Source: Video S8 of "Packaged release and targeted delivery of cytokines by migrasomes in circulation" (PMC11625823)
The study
The authors image monocytes in the liver vessels of living, anaesthetised mice and in culture, and study migrasomes, large vesicles (about 2 µm) that form on the retraction fibres at the rear of migrating cells. They compare wild-type (WT) cells with cells lacking Tspan9 (T9 KO), a tetraspanin membrane protein.

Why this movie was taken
It compares the two genotypes side by side in the same living vessels. Equal numbers of WT and T9 KO monocytes were labelled with anti-CCR2 antibodies carrying different coloured tags, mixed, and injected into the spleen of a WT mouse; the exposed liver surface was filmed by spinning disk microscopy. There is a single merged panel: WT monocytes yellow, T9 KO monocytes cyan, blood vessels (WGA) magenta. CCR2 antibody marks monocytes and material derived from them. Frames are 18 s apart; the printed clock (min:s) runs from 00:00 to 08:42. Scale bar 20 µm.

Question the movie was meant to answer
How do WT and T9 KO monocytes compare in shape, movement and any labelled material associated with them inside liver vessels?

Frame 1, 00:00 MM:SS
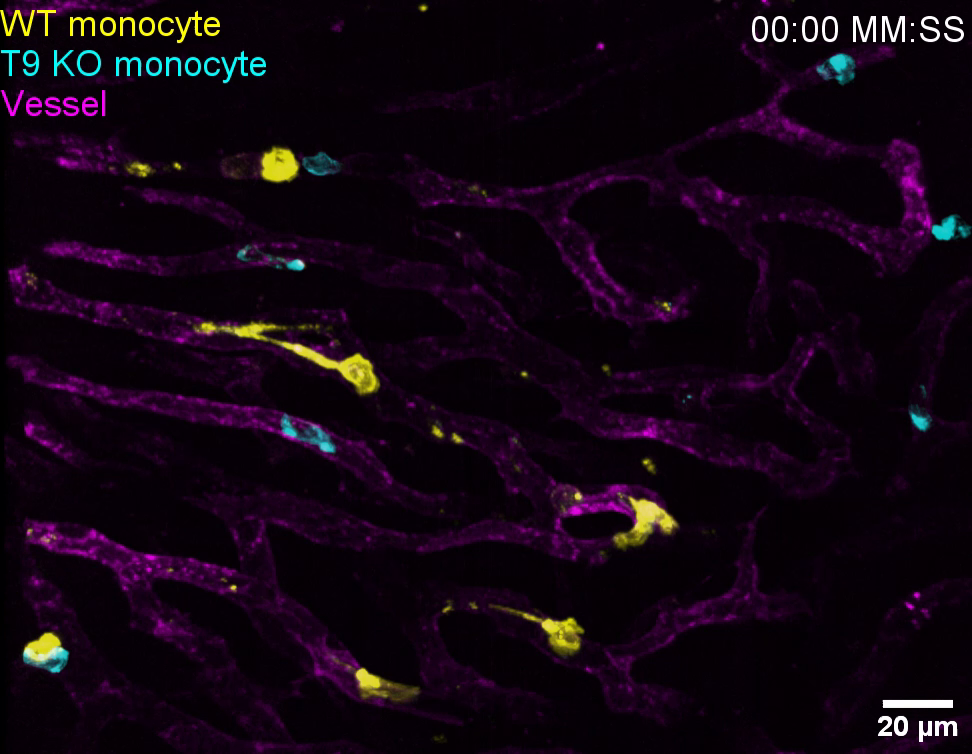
The system is the liver's sinusoids, a branching net of narrow capillaries whose sugar-rich lining binds WGA, with labelled monocytes lodged inside. Cells injected into the spleen drain through the portal vein straight into this bed, where monocytes can adhere to endothelium and crawl despite the blood flow. A crawling cell pulls its rear away from adhesion sites, drawing membrane into retraction fibres. In other cells, tetraspanins gather into stiff membrane domains that help migrasomes swell on those fibres. Mixing WT and T9 KO monocytes in one WT host exposes both to the same vessels and flow, so differences should point to the monocytes themselves.

At the start, several WT monocytes are already strongly polarised. One has a rounded body and a forked strand extending roughly 45 µm along its sinusoid; another has a thinner strand in line with separate CCR2-positive fragments. These are probably retraction fibres and shed material, though a still frame cannot show crawling direction, and flow could also stretch a tethered cell. WT-labelled puncta also lie in vessels away from any cell body. The T9 KO monocytes are mostly compact, with one or two modestly elongated and almost no separate puncta. Not every WT cell has a tail, and differences in antibody tag brightness could hide faint KO fibres.

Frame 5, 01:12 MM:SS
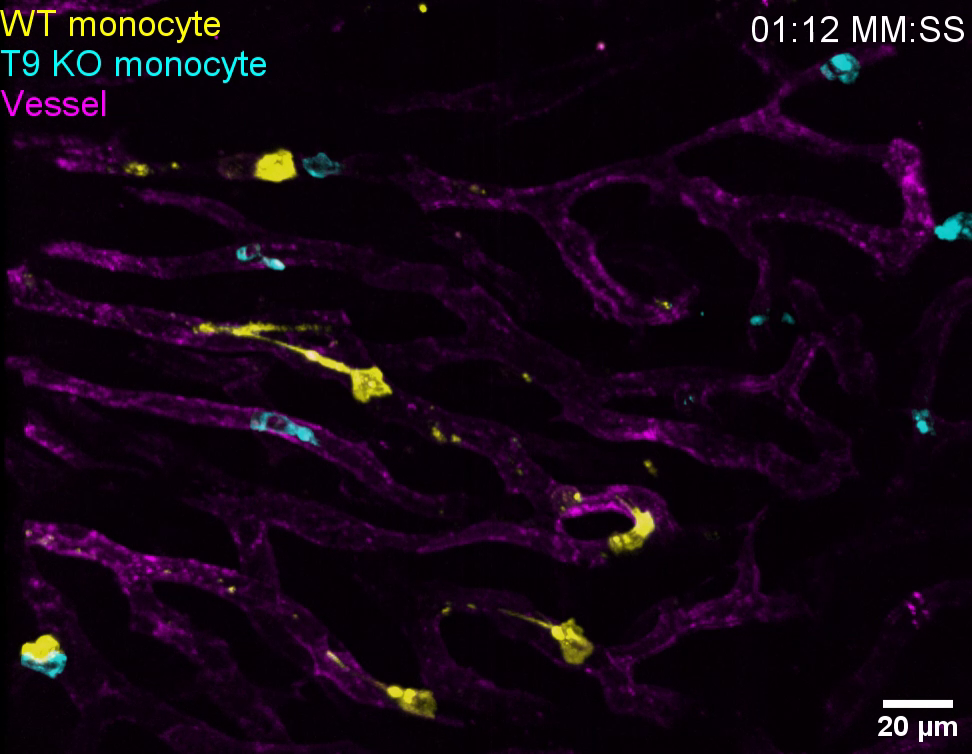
Several WT monocytes are crawling and drawing membrane out behind them, which settles the direction left open earlier: the strands are trailing. The cell with the forked tail advances about 4-5 µm while the far end of its tail stays anchored, so the connecting strand thins and lengthens. The lowest WT monocyte moves faster, its rear advancing roughly 8 µm and leaving a fine strand on the vessel wall, as expected for retraction fibres. WT puncta behind the neighbouring cell hold their positions, so they are probably stuck to endothelium. The WT monocyte at the vessel loop pulls in its outer protrusion and leaves thin fibres.

T9 KO monocytes can also move. One shifts about 6-7 µm along its sinusoid, opposite to the WT cells in nearby vessels, without a visible trail. Such opposed, gradual movement favours active crawling over passive drift, though local flow is unmeasured. Two small KO-labelled patches appear only at 01:12, perhaps part of a cell arriving or entering focus.

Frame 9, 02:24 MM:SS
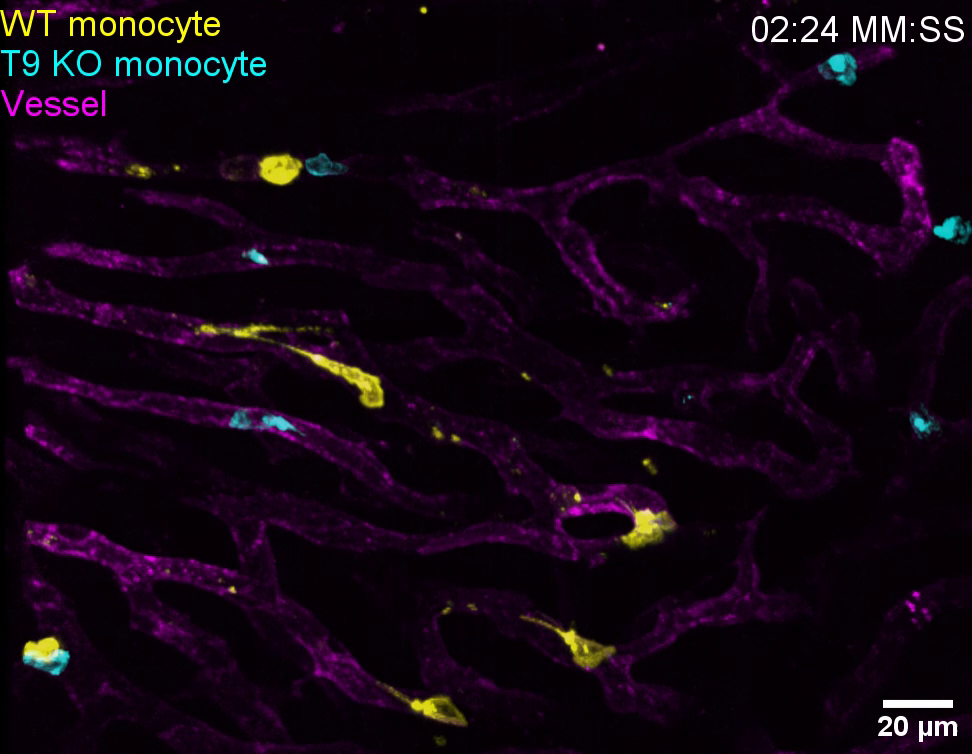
The WT monocytes keep crawling, but their tails are not permanent. The lowest WT cell advances about 8-9 µm while the far end of its fibre, anchored until 01:30, lets go before 01:48 and jumps forward roughly 13 µm. The break leaves a WT-labelled bead about 2 µm wide near the old anchor, and by 02:24 this bead has crept about 3 µm away from the cell. The two parts separating fits a fibre snapping under tension, though local flow could also carry the bead. Its size suits a migrasome, but a torn fibre tip would look alike. The WT monocyte above it broadens its front as its tail end also moves up, while puncta behind it stay put. The loop cell pulls in its lower edge and pushes outward again. The fork-tailed cell hardly advances; its body narrows and lengthens back along a thinned but still anchored strand.

T9 KO monocytes also remodel. One shifts about 5 µm further as a single elongated cell with a weakly labelled middle, perhaps its nucleus, while its rear narrows to a point. Another gathers into one patch. Neither shows a long tail, so motility does not obviously require Tspan9. The two small KO patches vanish by 01:48, so they were transient.

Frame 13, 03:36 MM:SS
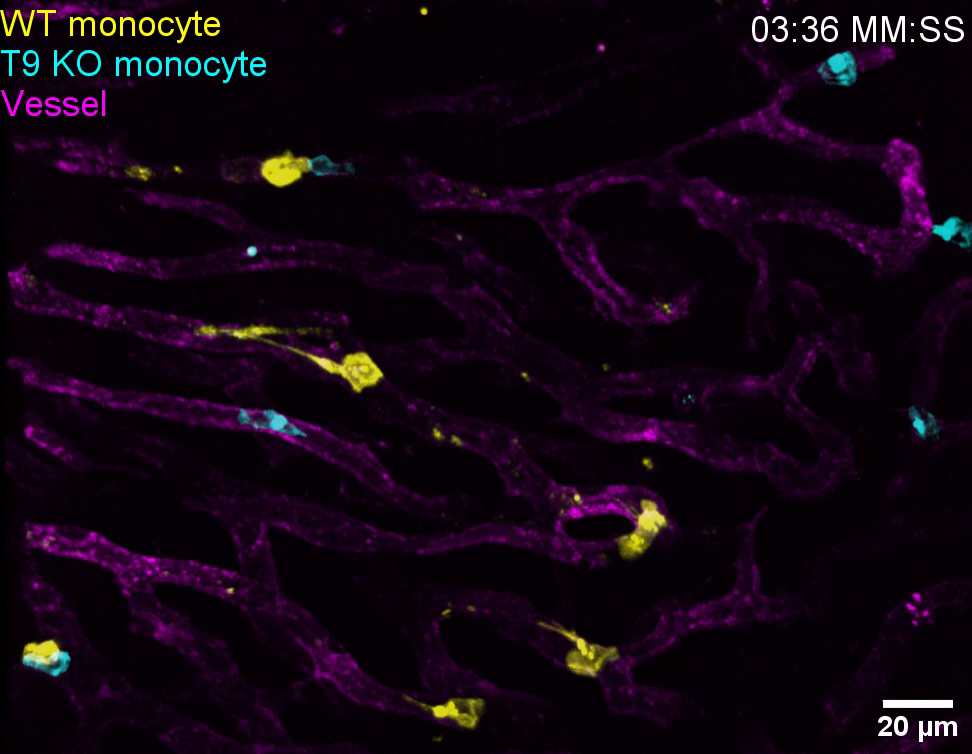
The fork-tailed WT monocyte loses its lead and springs back toward its own anchor. Its elongated front withdraws about 5 µm and rounds up by 03:00, then becomes angular again, while the strand stays attached behind. A weakened front adhesion would probably let tension in the tether and actomyosin contraction pull the body rearward, so a long fibre can restrain its cell as well as mark its route.

The lowest WT monocyte still advances about 5 µm, but its tail end moves up faster, shortening the fibre; the bead it shed stays behind. The WT cell above it draws its tail end in about 5 µm with little body movement. The loop cell bends along the vessel as its lower lobe extends. A WT monocyte beside a KO neighbour pushes a narrow process across the small gap and meets it by 03:00.

The central T9 KO monocyte reverses. At 02:42 a fine fibre about 5 µm long trails it; this is gone by 03:00, and the former rear then pushes out while the old front starts to withdraw. KO cells can therefore draw out a rear fibre, but this one is short and brief. The other KO monocyte, already one patch, shrinks in place to a round spot about 3 µm across, probably leaving focus.

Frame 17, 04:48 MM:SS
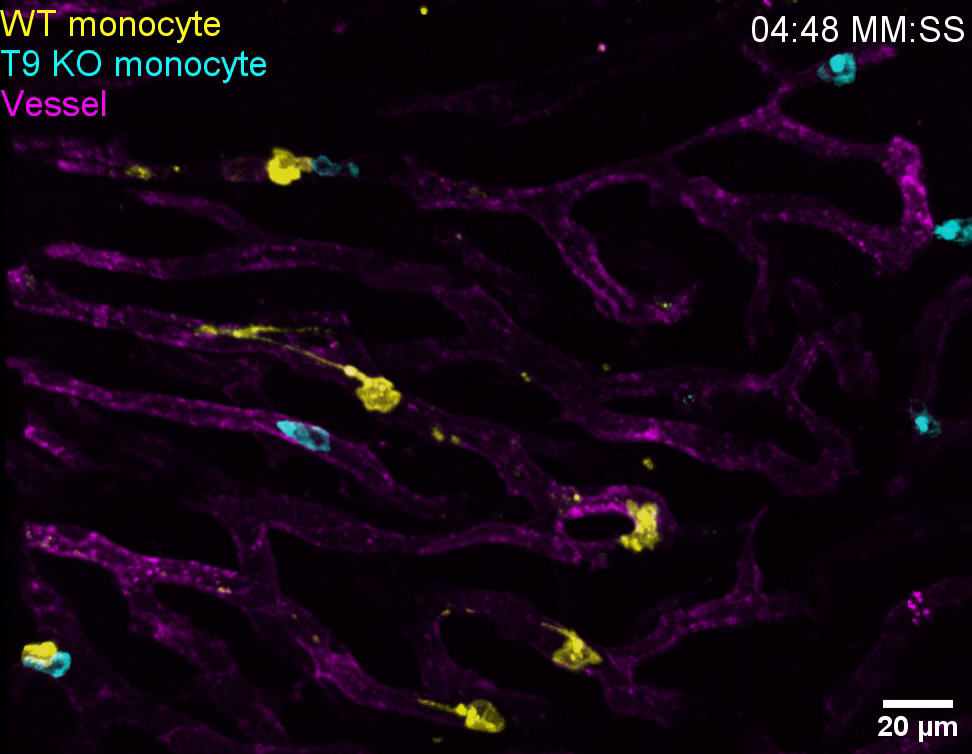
The fork-tailed WT monocyte regains its lead, so its earlier recoil was a setback and the anchor still holds. Its body advances about 8 µm while the strand thins to a fine line. By 04:30 a rounded, WGA-rich swelling about 3 µm wide stands out on the tail, joined to the body by a neck. It has ridden on the tail since the start and now moves up about as far as the body, so it is more likely cell rear being drawn in than a migrasome forming in place. The lowest WT cell moves about 6 µm, with a similar swelling between body and fibre. The WT cell above it withdraws its front about 5 µm while its tail end hardly moves, so this tethered cell also slips back.

One T9 KO monocyte, now reversed, travels about 9 µm in the same general direction as the advancing WT cells. Its rear closes up faster than its front advances, leaving a compact oval and no visible trail, so it probably releases its rear cleanly or leaves fibres too faint to detect. The small round KO spot shrinks further without moving and is gone by 04:30; this gradual fading favours the cell leaving focus over being washed away. Most WT puncta stay put.

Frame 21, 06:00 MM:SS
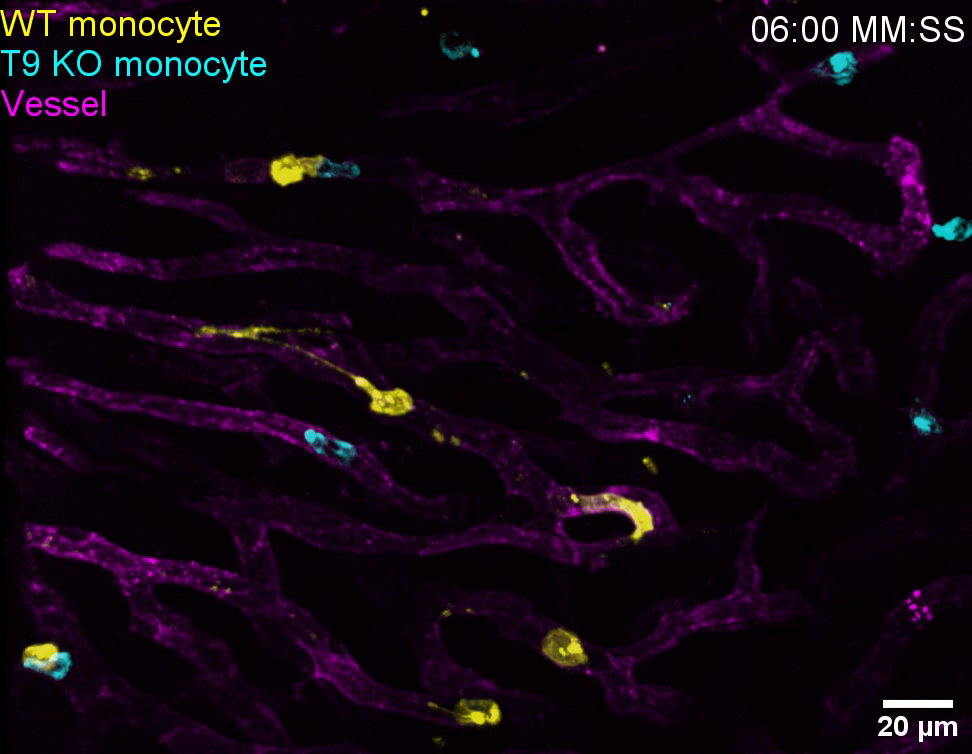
The loop WT monocyte shifts from turning on the spot to spreading along its vessel. It sends a broad, initially faint front about 13 µm into the upper arm by 06:00 while its lower end withdraws only slightly, so protrusion outpaces rear retraction. This front is presumably actin-driven; it runs over the arm where the cell's own thin fibres lay and meets a punctum that was already there.

Other WT cells reclaim membrane. The cell above the lowest one absorbs its tail, becomes oval and slips back about 3 µm, so not every tail becomes residue. The lowest cell stalls as its fibre shortens and its swelling merges with the body, while the fibre's far tip becomes a bright bead by 06:00. Elsewhere migrasomes form at fibre ends or branch points (PMC10397319), so this bead is a better candidate than the swellings. The fork-tailed cell advances about 4 µm and its swelling travels with it, again as expected for cell rear.

The central T9 KO monocyte covers about 8 µm, mostly after 05:24, with a bright rear knob but no long trail. Another KO cell or part appears by 05:06 and stays, having lodged or entered focus.

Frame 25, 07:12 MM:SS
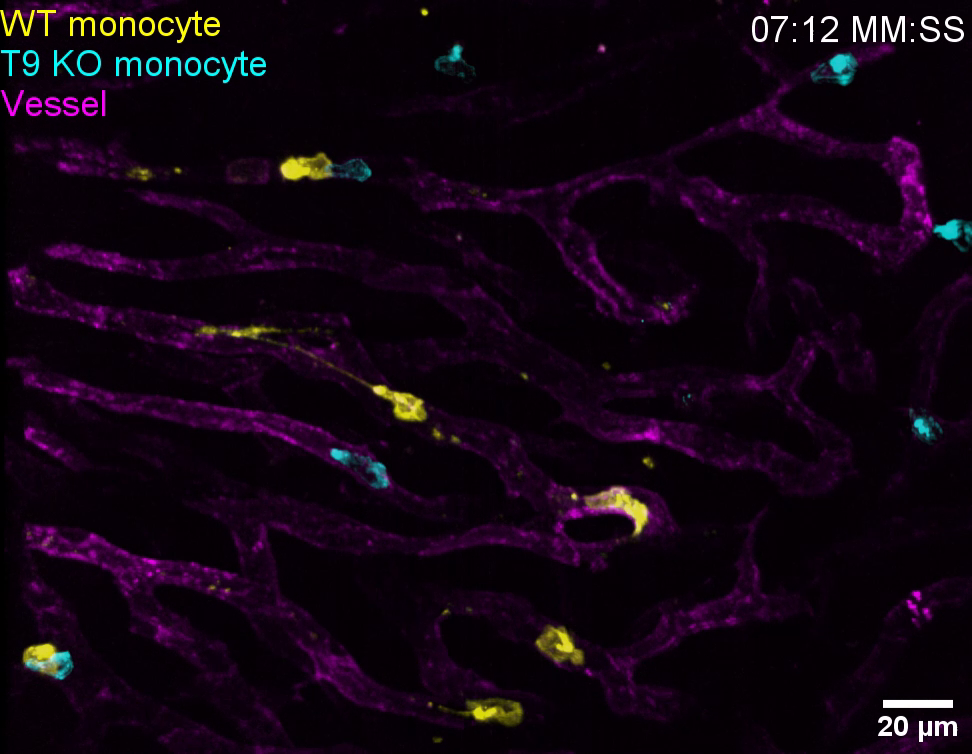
Fast crawling without a lasting trail is now clearest in the central T9 KO monocyte. It pushes out a faint, probably thin front by 06:18, which becomes denser as its rear knob follows steadily for about 9 µm. The knob stays with the cell and no fibre appears behind it, so protrusion and rear release remain well coupled without Tspan9.

The lowest WT cell shows the opposite. It resumes crawling, moving about 6 µm, and its fibre re-lengthens while the bead at the far tip holds its place on the vessel. By 07:12 the fibre has parted from the bead, leaving it as a separate body just over 1 µm wide. Staying behind as the cell leaves is what a migrasome would do, although a torn, adherent fibre tip remains possible. The fork-tailed WT monocyte advances about 5 µm, but its far anchor holds, so its strand is drawn out further. Its swelling again travels with the body, strengthening the cell-rear reading.

The loop cell's front was not yet stable: it withdraws about 5 µm by 06:18, then re-extends by 06:54, leaving the punctum in place. A tiny KO-labelled speck persists in a vessel, as it has since the start, so KO material is sparse rather than absent.

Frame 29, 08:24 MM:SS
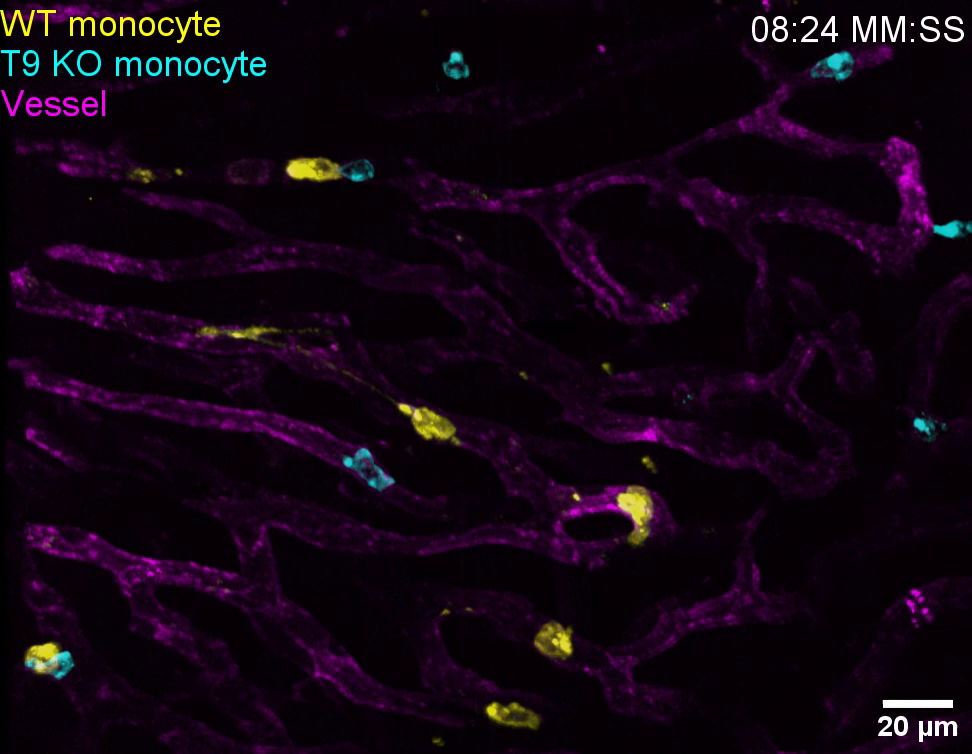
The fork-tailed WT and central T9 KO monocytes now diverge in speed, but it is the WT cell that leads, so Tspan9 status does not fix pace from minute to minute. The fork-tailed WT cell advances 8-10 µm with its swelling following, and the strand becomes fainter and beaded by 08:24 while the anchored fork stays put. That suggests a stretched tether under strain, although loss of focus could also break up the line. Its front reaches the WT puncta ahead, covering one; whether it engulfs it is unclear.

The lowest WT cell moves about 5 µm and the free end of its fibre is drawn after it until no fibre remains. The bead it left does not follow; it creeps slightly the other way and fades by 08:24. Older puncta in the same vessel fade with it, so a change of focus is likelier than loss of the bead. The loop WT cell again withdraws its upper front, by about 8 µm, mostly before 07:48, and pushes slightly down the other arm, as if still choosing a direction.

The central T9 KO monocyte slows: its rear knob closes 3-4 µm while its front barely advances, leaving a shorter, broader cell, still without a trail.

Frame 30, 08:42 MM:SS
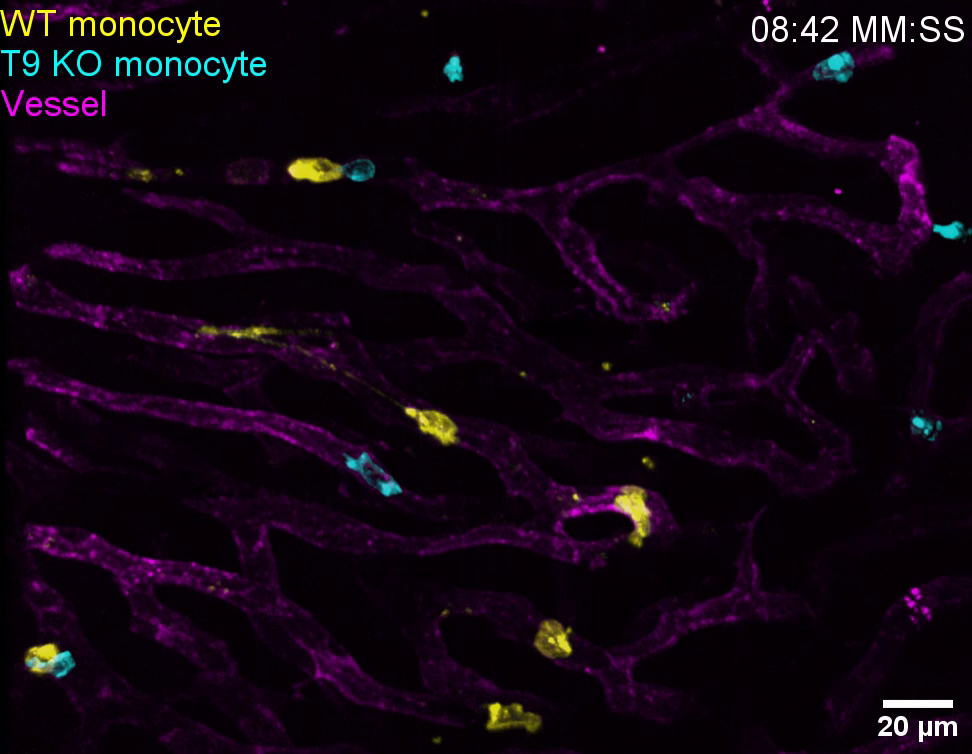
The central T9 KO monocyte speeds up again, this time from the front: its leading end moves about 3 µm in 18 s while its rear stays put, so the cell lengthens and narrows. Its rounded rear knob becomes one or two short points, probably membrane pulled taut at remaining adhesions. With the brief fine fibre of 02:42, this suggests Tspan9 loss need not prevent rear tethering, but no long fibre forms before the movie ends.

The fork-tailed WT monocyte advances about 2 µm, its swelling still following, and its broad front now covers the small WT-labelled piece ahead; uptake remains unproven. Its strand still reaches the anchored fork, so the strained tether has not failed. Other WT cells change little, and most puncta stay put.

Overall, both genotypes crawl and reshape, but long tails, the beads left when a fibre broke, and most separate CCR2-positive material are WT-labelled. That fits a Tspan9 role in trailing structures, though few cells, unequal tag brightness and unresolved migrasome identity limit the conclusion.

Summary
Monocytes adhere inside liver sinusoids and crawl by pushing out a front and releasing the rear; rear adhesions that hold draw membrane into trailing fibres. From 00:00 to 08:42 the fork-tailed WT monocyte advances about 25-30 µm while its fork stays anchored, stretching the anchor-to-body span from about 45 to 65 µm. It recoils by 03:00, recovers by 04:48 and runs fastest from 07:12 to 08:24. Its rear swelling is present from the start and travels with it, so it is probably cell rear rather than a migrasome. The lowest WT monocyte nets nearly 40 µm. Its fibre snaps forward before 01:48, leaving a bead about 2 µm wide, then re-lengthens and parts from a second, smaller bead by 07:12. Another WT cell reabsorbs its tail by 06:00, and the loop cell repeatedly extends and withdraws fronts. The central T9 KO monocyte first crawls one way, reverses at about 03:00, then covers about 35 µm without a long trail. Most WT puncta stay put, probably stuck to endothelium.

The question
The movie answers this partly. Both genotypes crawl, pause and reshape, and the most mobile cells cover similar distances, so motility does not obviously need Tspan9. Long trailing fibres appear only behind WT monocytes (00:00, 02:24, 04:48, 07:12). KO cells stay compact or modestly elongated; one trails a fine fibre about 5 µm long at 02:42, gone by 03:00, and shows short rear points at 08:42. Separate CCR2-positive puncta are mostly WT-labelled, about 40 against 5 at 00:00 by one brightness cut-off. Two WT beads are seen being left as a fibre breaks or detaches (01:48, 07:12); both are migrasome candidates, but torn fibre tips could look alike. This fits a Tspan9 role in trailing structures or migrasomes, as does the lower number of neutrophil migrasomes in Tspan9-deficient mice (PMC11251984). However, most WT puncta were present at 00:00, so their release was not seen. Few cells and possibly unequal tag brightness also limit the comparison.

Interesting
1. A long tether may restrain its cell: the fork-tailed WT monocyte springs back by 03:00 while its anchor holds. Moderately sure of the recoil, unsure of its cause. Laser-cutting the fibre should release the body forward; integrin blockade should weaken the anchor.

2. Fibre fate varies among WT cells: one persists, one is reabsorbed, and one breaks or detaches twice, leaving a bead each time. The first bead creeps about 6 µm away from its cell by 05:42, perhaps by recoil or flow. Where a fibre fails may decide how much membrane is left behind. Confident of the differing fates, unsure of the cause. Membrane, tetraspanin and integrin labels, with flow tracers, could test this.

3. A WT and a KO monocyte lie 1-3 µm apart in one sinusoid until a narrow WT process meets the KO cell at about 03:00; by 08:42 both have shifted about 10 µm the same way, the WT cell without a long tail. They may adhere, follow shared cues or be pushed by flow or by each other; because genotype alone does not guarantee a tail, such pairs are useful controls. Confident of the contact and joint shift, unsure of the reason. Tag-swapped pairs, flow measurement and adhesion blockade would help.

